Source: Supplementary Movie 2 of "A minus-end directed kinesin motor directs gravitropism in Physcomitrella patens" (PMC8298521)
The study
The authors screen for moss mutants with altered gravitropism of the protonemata (filaments that grow by extension of the apical cell), map the gene GTRC, which encodes a kinesin-family protein, and examine where the protein is in the cell and what it does in gravitropism.

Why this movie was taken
It images the kinesin and microtubules together in a living, light-grown protonemal cell of the GFP-GTRC/RFP-TUB line. GFP is fused to the N-terminus of full-length GTRC, replacing the gene in the gtrC-16 mutant; mRFP-alpha-tubulin labels microtubules. The single panel is a two-colour overlay, presumably GFP-GTRC in green and RFP-TUB in red, with overlap yellow. The authors say RFP-TUB is weak in tip cells of this line. A white arrow marks a GFP-GTRC signal they chose. No inhibitor or gravity treatment is mentioned. Spinning disk confocal; stated interval 630 ms, but the printed clock runs 0 to 43 s over about 51 frames, so the exact interval is unsure. Scale bar 5 µm.

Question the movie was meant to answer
How is GFP-GTRC distributed relative to microtubules, and does its position change over time, and if so, how?

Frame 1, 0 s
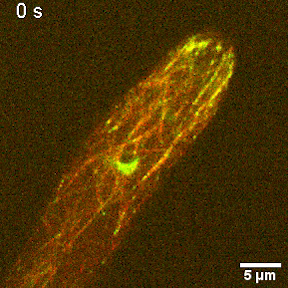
This is the tip-growing apical cell of a moss protonema, which extends at its dome, supported by largely lengthwise microtubules. In work on such cells, many microtubule plus ends face the apex and carry motors that organise transport and the growth site. GTRC/KCHb belongs to the KCH family, minus-end-directed kinesin-14s with an actin-binding calponin-homology domain, so it could link the two cytoskeletons. Its loss alters gravitropism, and the movie asks where the motor sits on microtubules and whether it moves. No gravity stimulus is mentioned, so this should show its everyday behaviour.

At the start, the motor is unevenly distributed over an intact array. Microtubules run along the cell and cross in its interior, while GFP-GTRC decorates some of them in patches and spots, and short GTRC-rich streaks lie near the flanks. The motor is concentrated at the apex, mostly on one shoulder of the dome, and coats filaments leading there from both sides. For a minus-end-directed motor, this could reflect binding to plus ends or delivery by growing ends, but one frame cannot reveal polarity or motion. The brightest pool forms a crescent roughly 19 µm behind the tip, cupping a dark body about 2 µm across, perhaps an organelle or vacuole; its identity is unknown.

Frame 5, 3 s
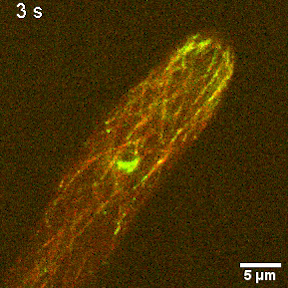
Within three seconds the kinesin redistributes on a moving microtubule array, while its large pools hardly change. The apical pool still sits on one shoulder of the dome, and the crescent stays behind the dark body, displaced by no more than about 0.2 µm. They could be anchored, or they could exchange molecules without changing shape.

Small GTRC patches behave differently. On the flank nearest the apical pool, a short streak draws together within the first second: its tipward part vanishes and a compact spot is left at its base-facing end, which itself shifts only about 0.2-0.3 µm, much like its neighbour. Motors may have collected at that end, or the tipward stretch may have lost its motors or left focus; one event cannot show stepping.

Microtubules turn over too: the strand crossing beside the dark body fades, and the long flank bundle loses continuity midway. Some may have depolymerised, though filaments drifting out of the thin focal plane would look similar. Near the dome, a GTRC-lined strand becomes more continuous, suggesting that growing or shifting microtubules are renewing the apical array.

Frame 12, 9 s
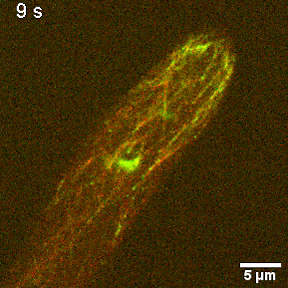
Away from the dome, GTRC now gathers at one place on an interior microtubule and stays there. A thin strand angles inward from just behind the apical shoulder and runs past this site, about 7-8 µm ahead of the crescent. GTRC builds up at the site from about 4 s, is strongest around 7 s, when it is about 1.4 times its starting level relative to the whole cell, and then weakens into a small haze. From 6 s the strand beyond the spot dims by about a third but can still be faintly traced. The spot therefore looks like an end without clearly being one. Walking motors might have piled up at an obstacle or crossing, but no approaching particles are resolved. Depolymerising ends in moss move at about 0.03-0.13 µm/s (PMC5944918), too slow to remove 3 µm in a second, so the dimming is probably partial loss of focus.

The long flank bundle is continuous again, so its earlier gap was probably filaments moving through the focal plane rather than lasting depolymerisation. The paired spots on the flank nearest the apical pool fade, whereas the crescent stays bright while edging slightly tipward, and the apical pool narrows slightly. The larger pools thus outlast the small motor patches.

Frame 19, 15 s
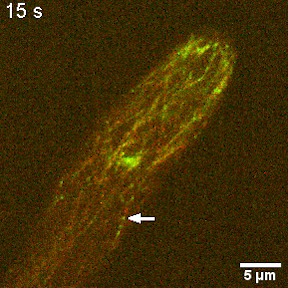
GTRC now moves in several places, and not all in the same direction. A bright spot that formed at the tipward rim of the dark body travels about 0.8 µm in this interval, around the body toward the cell base and one flank, reaching the crescent's edge at roughly 0.13 µm/s. Meanwhile the crescent creeps about 0.4 µm toward the tip, with its front and rear edges moving together and its tubulin signal shifting with it, while fixed flank spots and most of the cell outline stay put. Motor walking could move the spot; the crescent is more likely carried by, or tilting with, whatever organelle the dark body is.

On the flank behind the crescent, the signal the authors begin marking at 12 s is a faint spot just tipward of an existing GTRC streak. It edges only about 0.2 µm toward the base by 15 s, too little to establish stepping.

The inward strand reappears beyond the interior GTRC site by 10-12 s, so the site was probably not the strand's end. From 13 s the tipward part becomes faint while a motor haze stays, held perhaps by something else. Near the dome, another filament bends and a bright GTRC spot gathers on the flank.

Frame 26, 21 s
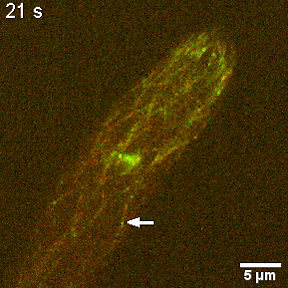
The marked GTRC cluster now creeps toward the cell base. It hardly advances until 17 s, then moves along the flank, ending about 0.6-0.7 µm farther back, so it averages roughly 0.1 µm/s. By 18-21 s a thin microtubule is visible both tipward and baseward of the cluster, placing the movement along a filament rather than at a shrinking end. This strengthens the case for walking: if that microtubule's plus end faces the tip, a minus-end-directed motor would travel this way, and the rice relative OsKCH2 has such activity (PMC5852081). Another GTRC spot about 3 µm tipward on the same flank stays put, so neither the cell nor the whole flank is drifting; sliding of this one filament remains possible. The GTRC streak ahead of the cluster fades, but no merger is resolved.

The curved filament near the dome is lost and the apical pool becomes dimmer and more diffuse. The crescent makes its last 0.2-0.3 µm of tipward movement and stops, losing its arm around the dark body and leaving a compact wedge. The small spot that came around the dark body slows and settles at the wedge's corner, where a motor-decorated strand meets it.

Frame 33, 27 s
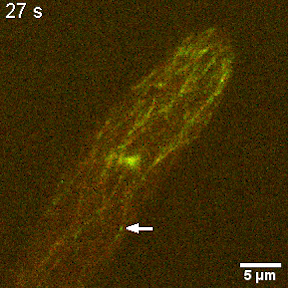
The marked GTRC cluster keeps travelling toward the cell base, adding about 0.6 µm in 6 s. It moves in small advances and near-pauses, and has covered about 1.2 µm since 15 s without a clear reversal. Such persistence fits directed transport better than diffusion. Shrinking microtubule ends in moss can retreat at a similar speed, about 0.13 µm/s for the faster end (PMC5944918), but a microtubule remains visible both tipward and baseward of the cluster, which argues against a ride on such an end. Minus-end-directed walking is the likeliest explanation if the plus end faces the tip, though sliding of the whole filament is not excluded. Roughly 0.1 µm/s is what a related rice KCH motor does alone on a microtubule in vitro, 0.115 ± 0.058 µm/s (PMC5852081), so the pace by itself needs no drag from actin.

The wedge-shaped pool stays in place, so the cell is not drifting and most of this GTRC is not travelling as a body. Toward the apex, GTRC now lines longer, more continuous lengthwise strands, and the shoulder pool is less distinct. The motor may have spread along microtubules, or these may have settled into focus.

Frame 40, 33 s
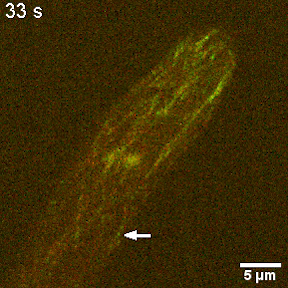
The marked GTRC cluster keeps moving toward the cell base, adding about 0.8 µm in 6 s, mostly in the first three seconds before it slows. It has now covered about 2 µm since 15 s. A thin microtubule remains faintly visible tipward of it at 28 s and again at 32 s, so the cluster still appears to follow a filament. This sustained, uneven travel favours minus-end-directed walking, perhaps interrupted by obstacles or motor exchange; filament sliding remains possible.

The motor also marks the base-facing end or kink of an interior strand and stays there through most of the interval, as would happen if motors collected at a minus end, although polarity is unknown.

The wedge-shaped pool loses nearly half its GTRC signal without spreading or moving, while GTRC in the cell as a whole falls by only about 15% and the flank bundle stays bright and draws into a straighter line. Bleaching alone is therefore unlikely. The tubulin-channel signal there falls much less, so the motor may be leaving the pool rather than the whole pool leaving focus. The bundle's basal end lengthens about 1.5 µm around 32-33 s, too fast for ordinary growth, suggesting sliding or a focal shift.

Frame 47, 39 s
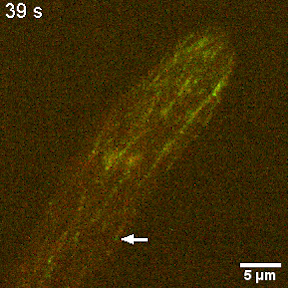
The marked GTRC cluster keeps creeping toward the cell base but slows, adding only about 0.4 µm in 6 s and nearly pausing around 36 s. It has covered about 2.4 µm since 15 s without a clear reversal. A faint filament lies tipward of it again at 39 s. This still favours minus-end-directed walking, with filament sliding not excluded.

The pool behind the interior strands resolves into two parts. On one side, GTRC brightens between 35 and 37 s where a lengthwise strand meets the pool, then softens, while the other part fades. The motor may be collecting at a base-facing microtubule end, but no arriving particles are resolved. Just behind the pool, a GTRC spot holds its place from 36 to 38 s and then weakens, so not every cluster travels.

GTRC also stays concentrated on the flank behind the dome, though the centre of this accumulation eases about 0.4 µm toward the base. That is a shift within an extended patch, which walking or a change of filament could produce. The flank bundle's basal end fades and reappears, making a focal shift likelier than sliding for its earlier lengthening.

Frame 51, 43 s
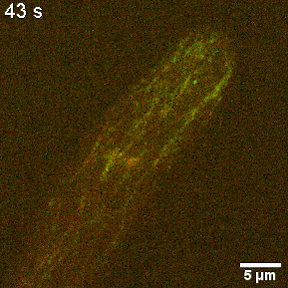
The GTRC cluster probably continues toward the cell base until the end. The authors stop marking it after 40 s, but a signal in line with it sits about 0.7 µm farther back by 43 s, bringing its travel since 15 s to roughly 3 µm. A faint, GTRC-lined filament now leads tipward from it along the flank, strengthening the link to a microtubule. Minus-end-directed walking remains the best explanation if plus ends face the tip; filament sliding is not excluded.

The pool reorganises in place. At 41 s GTRC forms one spot where the interior strand meets it and another at its base-facing edge. By 42 s a streak extends over 1 µm beyond that edge, faster than the marked cluster moves, so a filament tilting into focus or sliding is likelier than walking. The neighbouring part looks relatively richer in tubulin, so GTRC does not simply follow microtubule density, although red autofluorescence could mimic this.

Overall, the motor shows persistent basal travel of small clusters alongside larger pools that shift little or, like the crescent earlier, creep the other way; how either serves gravitropism remains untested here.

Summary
The tip-growing moss cell keeps a lengthwise microtubule array on which GTRC, a motor of the minus-end-directed, potentially actin-binding KCH family, forms both large pools and mobile clusters. At 0-9 s GTRC lines filaments converging on one shoulder of the dome and fills a crescent about 19 µm behind the tip. From 9 to 21 s the dome pool becomes diffuse, while strands appear and vanish, partly through focal shifts. Over the first 18 s or so the crescent creeps about 1 µm toward the tip, then stops as a compact wedge, while a small GTRC spot travels more than 1 µm the other way around the dark body to meet it (8-21 s). The marked cluster is nearly still at first, edges forward from about 10 s and from about 17 s travels along a flank filament toward the cell base, covering roughly 3 µm between 15 and 43 s at about 0.1 µm/s by the printed clock, with near-pauses and no clear reversal. From about 25 s the wedge loses its GTRC much faster than the cell as a whole, and it later splits into two parts. Walking toward minus ends is the likeliest cause of the marked basal travel. Both labels fade overall, probably partly from bleaching, so late dimming elsewhere does not show motor loss.

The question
The movie answers this partly. GTRC overlaps microtubules unevenly, as patches, spots and coated stretches, and is concentrated near the dome and in an interior pool (0, 9 s); the tubulin-rich part of that pool at 43 s suggests that motor and microtubule density can differ. Its position does change: the marked cluster moves basally at 21, 27, 33 and 39 s, with a probable continuation at 43 s, when the arrow is gone. A filament visible both tipward and baseward of it at 18-27 s supports movement on a microtubule and argues against riding a shrinking end; a GTRC spot that stays put farther tipward on the flank argues against drift. The speed fits single-motor movement of the rice relative OsKCH2 (0.115 ± 0.058 µm/s; PMC5852081), and would be about 0.15 µm/s if the stated 630 ms interval is right. In the companion movie of a dark-grown cell, a marked cluster moves about 0.5 µm/s, so speed varies between cells or conditions. Polarity was not marked, so minus-end-directed walking is inferred, and filament sliding remains possible. One long track and one short one cannot establish typical behaviour.

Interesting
1. GTRC recurs at one interior site, 7-8 µm ahead of the crescent. It gathers on a strand at 4-9 s, a haze remains at 21 s after that strand is lost, and another strand ends or kinks there at 33 s. The first strand faintly continued past the site, so a crossing or organelle contact is as plausible as a minus-end anchor (moderate confidence in recurrence, low in cause). Test with a minus-end or nucleation marker and organelle dyes.

2. The crescent first moves tipward with its tubulin-channel signal, then stops and loses GTRC: from 25 to 33 s its signal nearly halves while the whole cell's falls about 15%. Motor may be released while microtubules remain, but unequal bleaching, tilting of an organelle or chloroplast autofluorescence could contribute (moderate confidence in the movement and dimming, low in cause). Test with FRAP, z-stacks and an unlabelled control.

3. Opposite movements coexist: small clusters go basally while the crescent goes tipward, and fixed GTRC spots on the flank do neither. Motors might walk in the clusters, be held by actin in the fixed spots, and be carried by an organelle in the crescent (low confidence). Test with actin depolymerisation, a calponin-homology-domain deletion, and EB1 with tubulin bleach marks to separate walking from sliding.

